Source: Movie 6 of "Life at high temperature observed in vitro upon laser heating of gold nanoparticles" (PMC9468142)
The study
The authors heat a microscopic area of a sample by shining an infrared laser on a coverslip covered with gold nanoparticles, so that heat-loving microorganisms can be filmed on an ordinary high-resolution microscope. The same quantitative phase camera maps temperature and measures dry mass.

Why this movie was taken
It follows a group of 13 spores of the thermophilic bacterium Geobacillus stearothermophilus (optimal growth about 60–65 °C) in LB medium, kept under laser heating. No fluorescent label is used. The single panel is an optical path difference (optical thickness) image, left colour bar in nm: darker brown means optically thicker, pale means thinner. The curved lines are isotherms, coloured by the right-hand bar in °C; those labelled are 50, 55 and 60 °C, hotter towards the lower left, and the spores lie between 55 and 60 °C. 60x oil objective. Laser on at time 0; printed clock runs from 2 to 906 min, about 2 min per distinct frame. Axes appear to be pixels; scale bar 10 µm.

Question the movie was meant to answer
What, if anything, does each spore do during sustained heating, and when?

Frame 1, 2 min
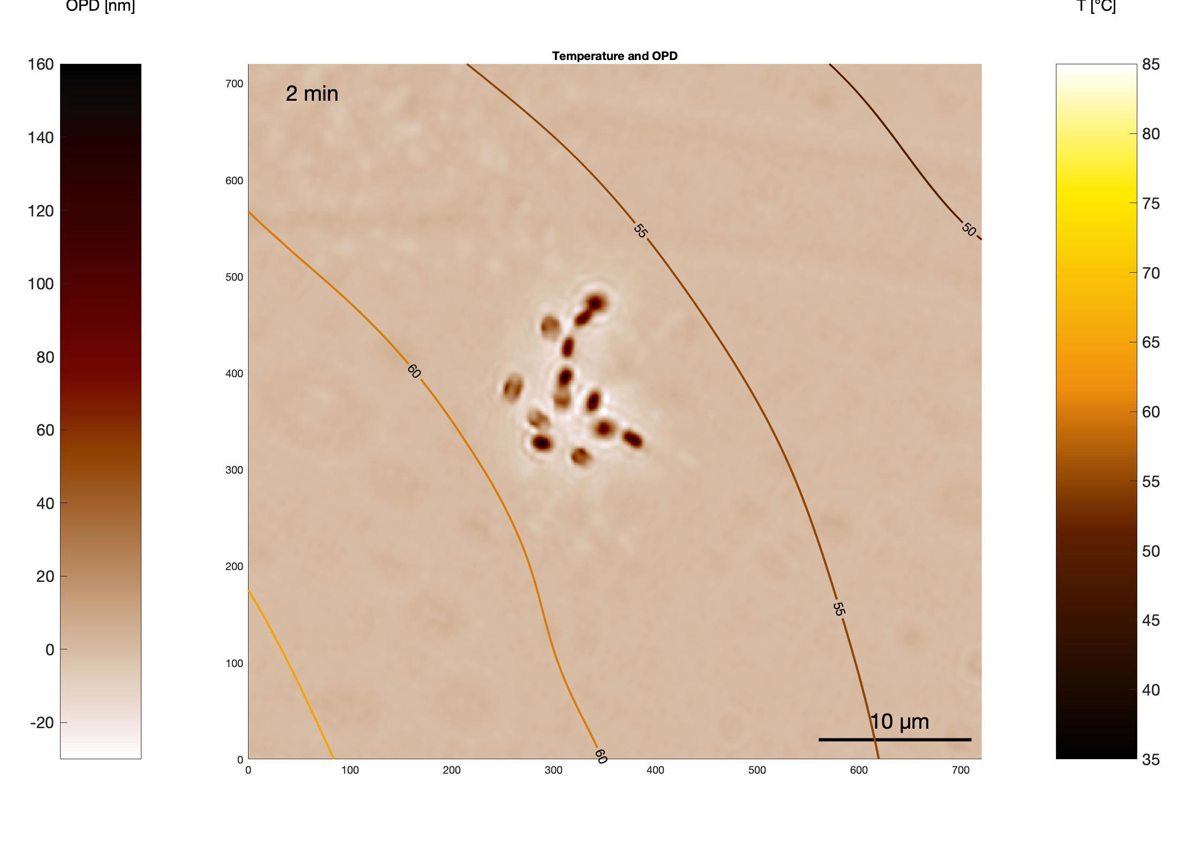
These are 13 dormant-type cells of *Geobacillus stearothermophilus*, each a spore whose dehydrated core is packed with DNA, protein and calcium dipicolinate and is wrapped in a peptidoglycan cortex and protein coats. In *Bacillus*-type spores generally, nutrients bind receptors in the inner membrane, the core releases its dipicolinate, enzymes digest the cortex and water rushes in. The core swells and its refractive index drops, metabolism restarts, and a rod later grows out of the coat. Heat can also prime these receptors, a step called activation. LB supplies nutrients and the laser holds the group at 55–60 °C, just below or at the edge of the growth optimum, so the experiment tests which spores leave dormancy, when, and whether their descendants proliferate.

At 2 min no cell has grown out as a rod. Eight spores are compact ovals of high optical thickness, as expected of dry, dense, dormant cores. Five others, interspersed among them, look much thinner and patchy. They could be dormant spores lying tilted or out of focus, spores that have already hydrated, or damaged spores; one frame cannot separate these. Because pale and dense spores lie side by side at nearly the same temperature, local heating is unlikely to explain the difference.

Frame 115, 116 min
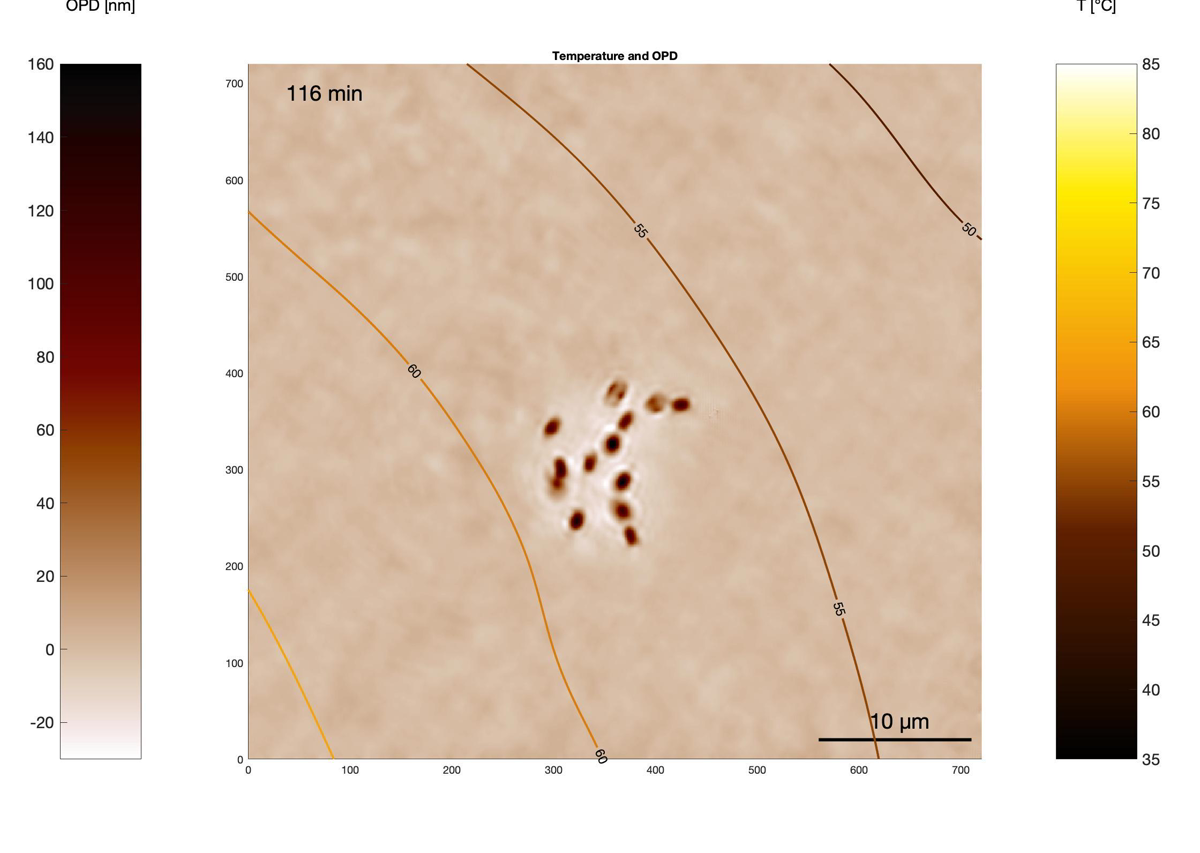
The first spore has germinated, at about 82–86 min. It lies at the hotter side, overlapping a neighbour. Within about 4 min it lost roughly 40% of its integrated optical thickness, which scales with dry mass, while other spores in focus kept theirs. The step fits release of dipicolinate and core hydration: in single *G. stearothermophilus* spores dipicolinate leaves within 1–2 min [PMC3772816]. It has since stayed thin and blurred, and regains mass slowly from about 100 min, as a cell restarting synthesis would. Overlap with its neighbour makes this less certain than an isolated spore would.

The other 12 remain oval, with no rod and no lasting loss. Most pale spores of the start became dense within 10 min, and several at the far end faded and recovered together, which fits changing focus or height: a germinated core does not become dry and dense again.

The group made its largest shift within the first few minutes and then nearly held its layout. Dormant spores cannot swim, so this was probably passive drift or settling, followed by weak adhesion.

Continued dormancy in LB suggests that most germinant receptors are not yet sufficiently activated. In other work, activation at 100 °C raised the fraction germinating in 30 min from about 54 to 98%, and lag lengthened below 65 °C [PMC3772816].

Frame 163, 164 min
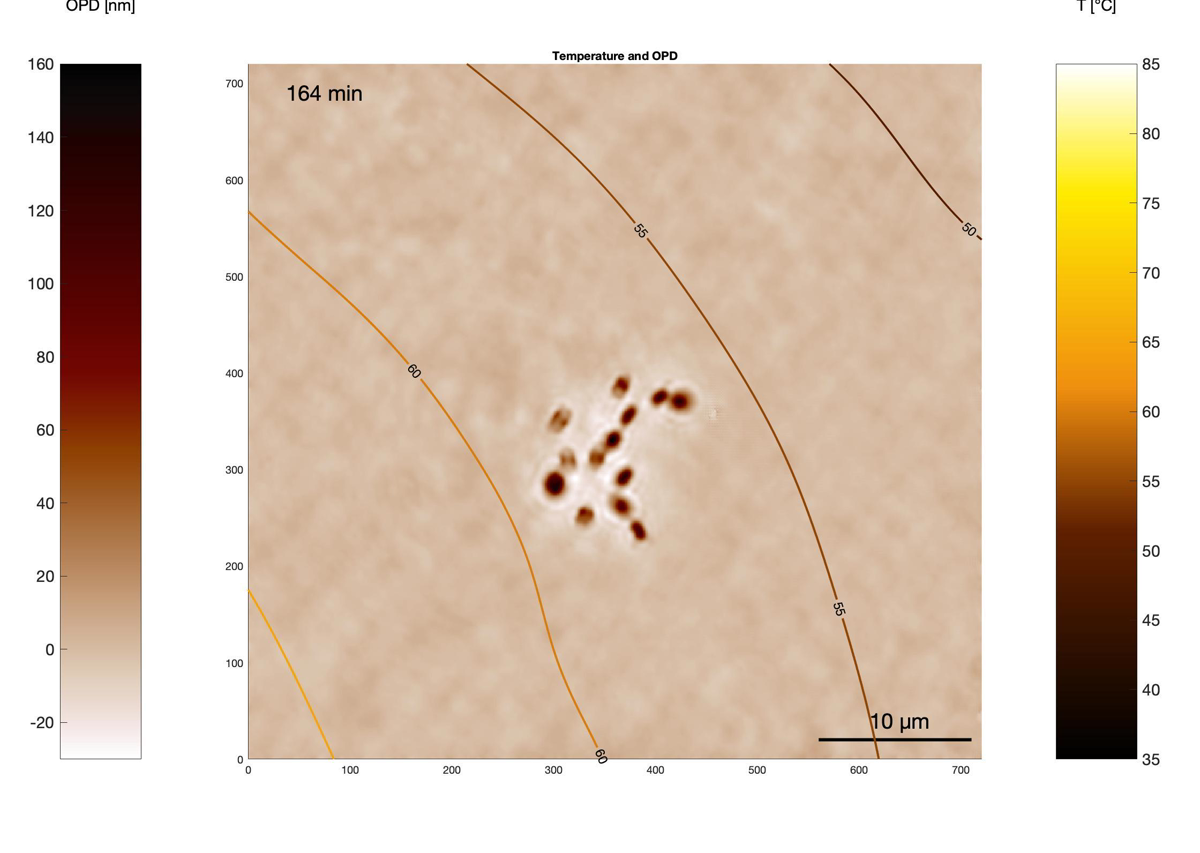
The first germinated spore is now growing out, apparently standing on end. Its integrated optical thickness roughly doubled between about 94 and 164 min, and it has gone from a faint, elongated blur to a broad, round, very thick spot. Tipping upright can concentrate the optical thickness, because light then crosses the long axis, but it cannot add dry mass. The gain therefore points to synthesis in a hydrated cell that is already elongating. Its mass doubled in about an hour, slower than vegetative growth usually is, as expected while metabolism is being rebuilt. No rod is yet visible in profile.

The other 12 spores are still countable and oval. The group barely changed until about 152 min, then shifted and tilted within a few minutes while largely keeping its arrangement. Dormant spores have no active motility, so they probably cling to one another and move passively; the elongating cell beneath or beside them may contribute.

The two pale spores on the cooler side regained optical thickness while several on the hotter side became patchy and thin. This opposite, regional switch argues against hydration in those spores and for tilt of the cluster, because germination is a one-way loss of core density in individual spores.

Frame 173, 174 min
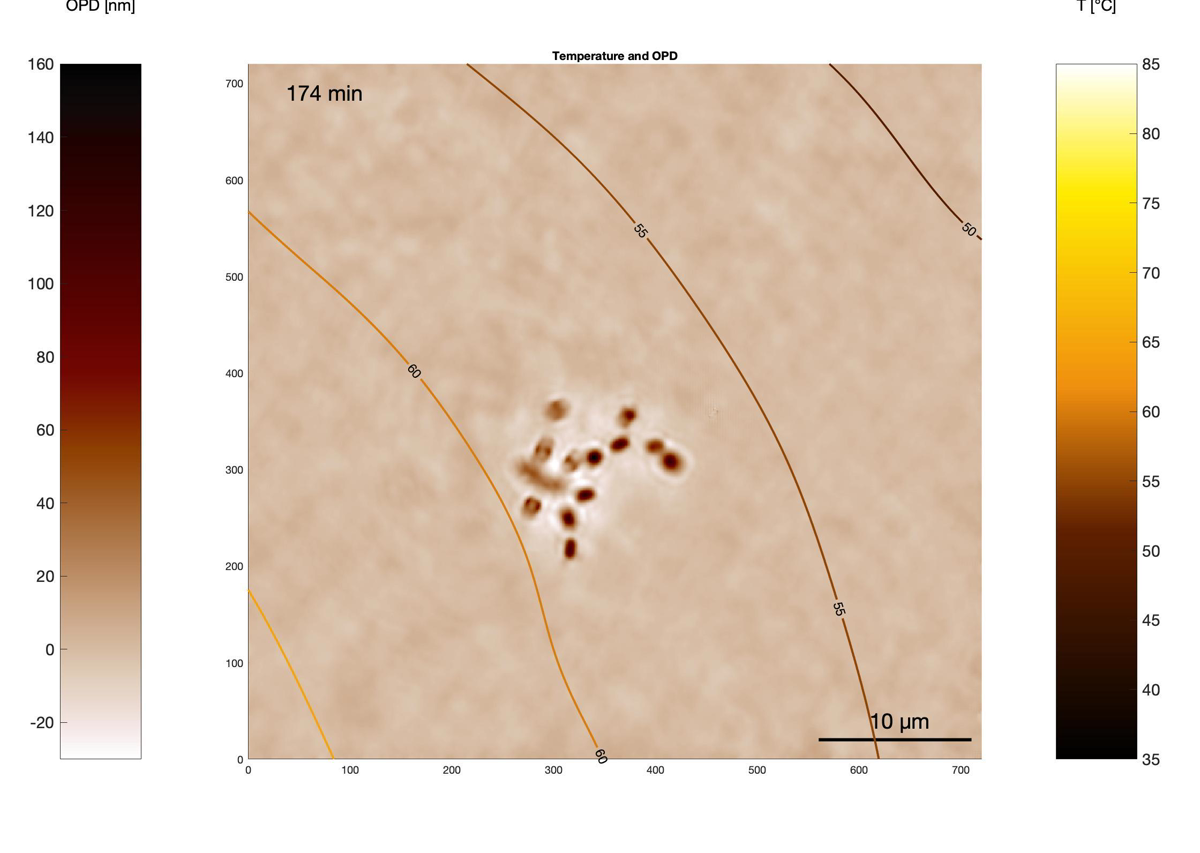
The first founder is now seen as a vegetative rod, and a second spore has just germinated. Between 168 and 170 min the thick round spot on the hotter side gave way to a thin, roughly 4 µm cell, much longer than a spore. Its lower optical thickness fits a hydrated cytoplasm without the dense core. Growth to that length in 2 min is implausible, so the upright cell has probably tipped flat. The 12 remaining ovals plus this rod still make 13, so no division is evident.

The second spore, next to the one at the cooler end, lost about a third of its peak optical thickness between 170 and 172 min and kept thinning, while its dense neighbour hardly changed. It had been dense since about 154 min. A step this fast in one spore fits dipicolinate release and core hydration, although the group was still moving, so tilt needs later frames to exclude.

The group turned sharply by 166 min, then shifted more gently, keeping its neighbour order, so the spores seem to cling together. The rod may be levering or pulling the cluster by growth or flagella, but flow is possible. Equally warm neighbours remain oval and dense, suggesting individual differences in dormancy.

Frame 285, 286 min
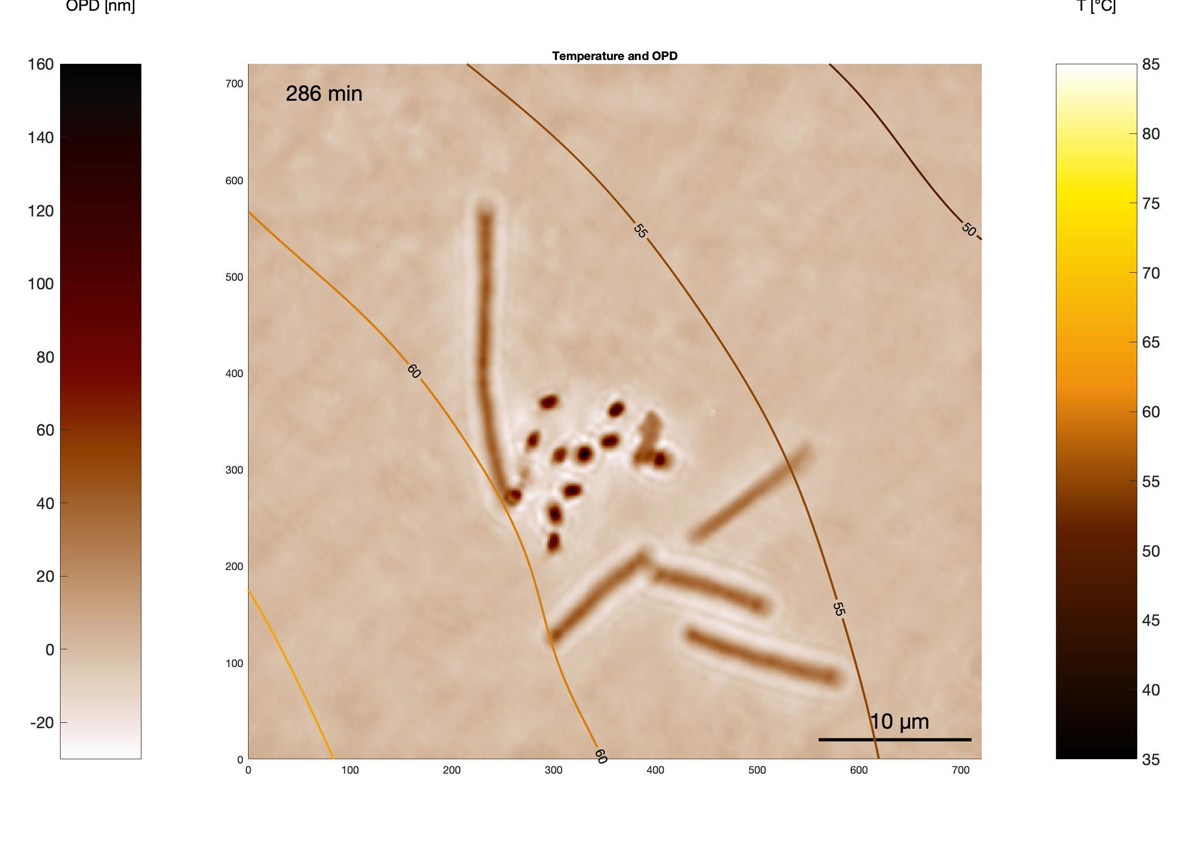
The first germinated spore has founded a fast-growing lineage at 55–60 °C. Its rod extended slowly until about 194 min, then total visible cell length rose from roughly 9 µm at 210 min to about 43 µm at 266 min, doubling about every 25 min. It pushed out through the group as a chain whose first sharp bend had parted by 256 min and whose second had parted by 268 min. Five separate rods or chains are visible now, so daughters have divided and separated. The longest, about 20 µm, probably contains several cells whose septa are unresolved.

The second spore, near the cooler end, is growing out. It stayed thin after its abrupt loss at about 172 min, so tilt is now unlikely. Its integrated optical thickness then rose from about 188 min with a doubling of roughly 65 min, its outline was uneven by about 226 min, and a short outgrowth was clear by 266 min, about 95 min after hydration. It is now a stubby, thin cell of about 3 µm beside a still-dense neighbour.

Eleven spores show no outgrowth, and previously pale ones are dense again. The spores hardly moved while the lineage grew past, weakening my suggestion that the rod was dragging the cluster.

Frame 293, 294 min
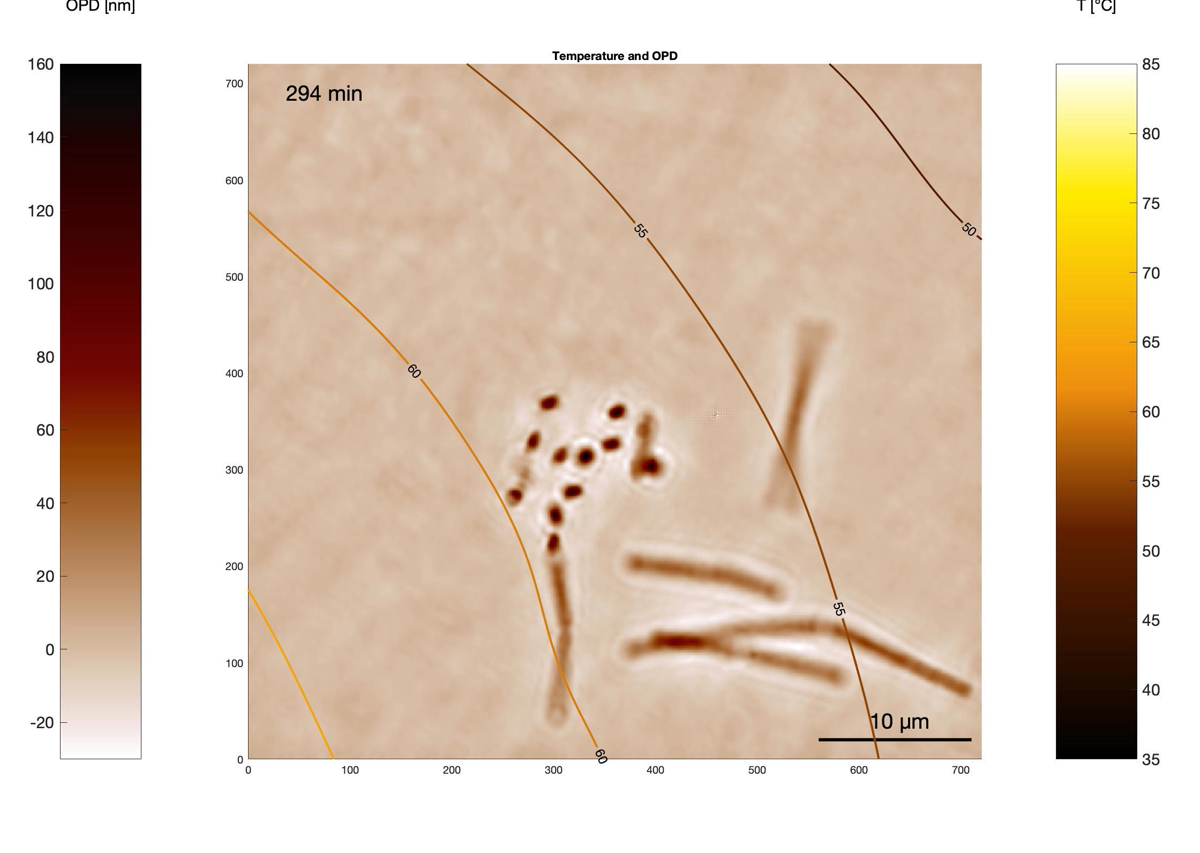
The first lineage is still growing, and its rods are loose and mobile rather than anchored. Two rods that can be followed lengthened over 8 min, one from about 8 to 10 µm and the other from about 10.5 to 12 µm. This is compatible with the earlier estimate of doubling every 25 min or so. Five rods or chains remain, so no new separation is evident.

The roughly 20 µm chain probably left the hot side of the spores and crossed to the cooler side, since a body of that length appears there next. The rod near 55 °C turned, and its fanned-out ends suggest it pivoted during image averaging. *G. stearothermophilus* can carry flagella, but Brownian motion could also move free rods this far in minutes. Uniform flow is unlikely, because one rod rotated while another barely shifted.

The second germinated cell has a more defined rod shape but is still only 3–4 µm long, so it remains in early outgrowth. Eleven spores stay dense and stationary, probably adhered and dormant.

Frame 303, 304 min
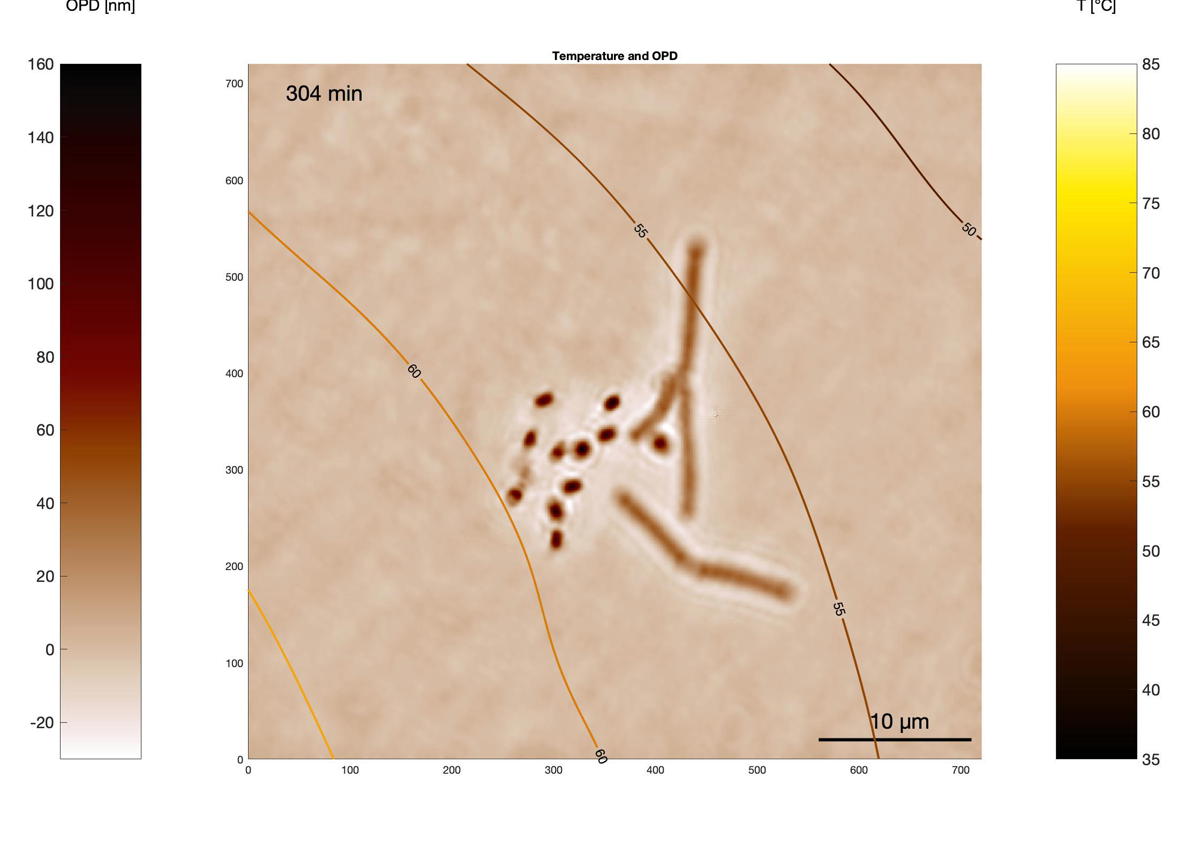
The first lineage keeps growing and dividing, and its daughters are now dispersing. The rod beside the spores lengthened from about 10 to 13.5 µm, matching the earlier 25 min doubling. A notch at its middle became a sharp hinge by 304 min, so a septum has probably split it into two similar daughters still joined at their walls. The long chain, kinked at 294 min, had parted into two rods by 298 min, probably as autolysins cut the shared wall.

Most loose rods left the imaged area by 302 min, while others passed through or returned, so visible length no longer measures this population. The roughly 18 µm chain now beside the second germinated cell arrived within about 2 min; it did not grow there. Swimming, diffusion or flow could have carried it.

The second cell elongated from under 4 to about 5 µm and swung away from its adjacent spore, so outgrowth continues. Eleven spores remain compact, with no new germination.

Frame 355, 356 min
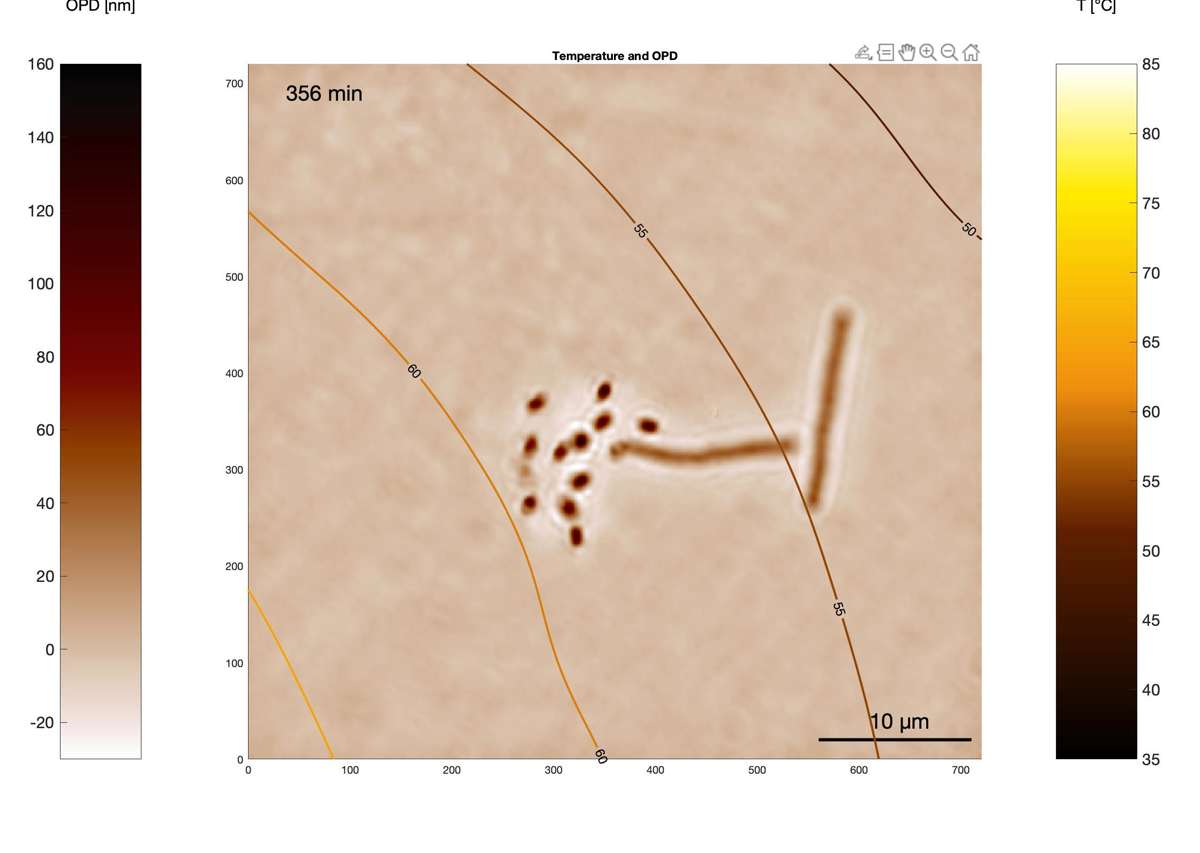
The second spore's outgrowth has become a fast-growing lineage of its own. Its cell lengthened from about 5 to 11 µm by 322 min and 20 µm by 346 min, and its two products now total about 27 µm. From 322 min this is one doubling every 26–27 min, close to the first lineage, so the two differed mainly in when they left dormancy. The rod bent sharply near its middle by 346 min and had parted there by 348 min, probably as autolysins split a septum. Each product is now 13–14 µm and may hold further unresolved septa.

The pole nearest the spores carries a small irregular knob, probably the shed spore coat. The dense spot within the rod at 314–338 min was an overlapping dormant spore, not a new endospore: the two later separated.

The first lineage's loose rods had left view by 322 min. Eleven spores remain compact, with only slight shifts, so no third germination is evident.

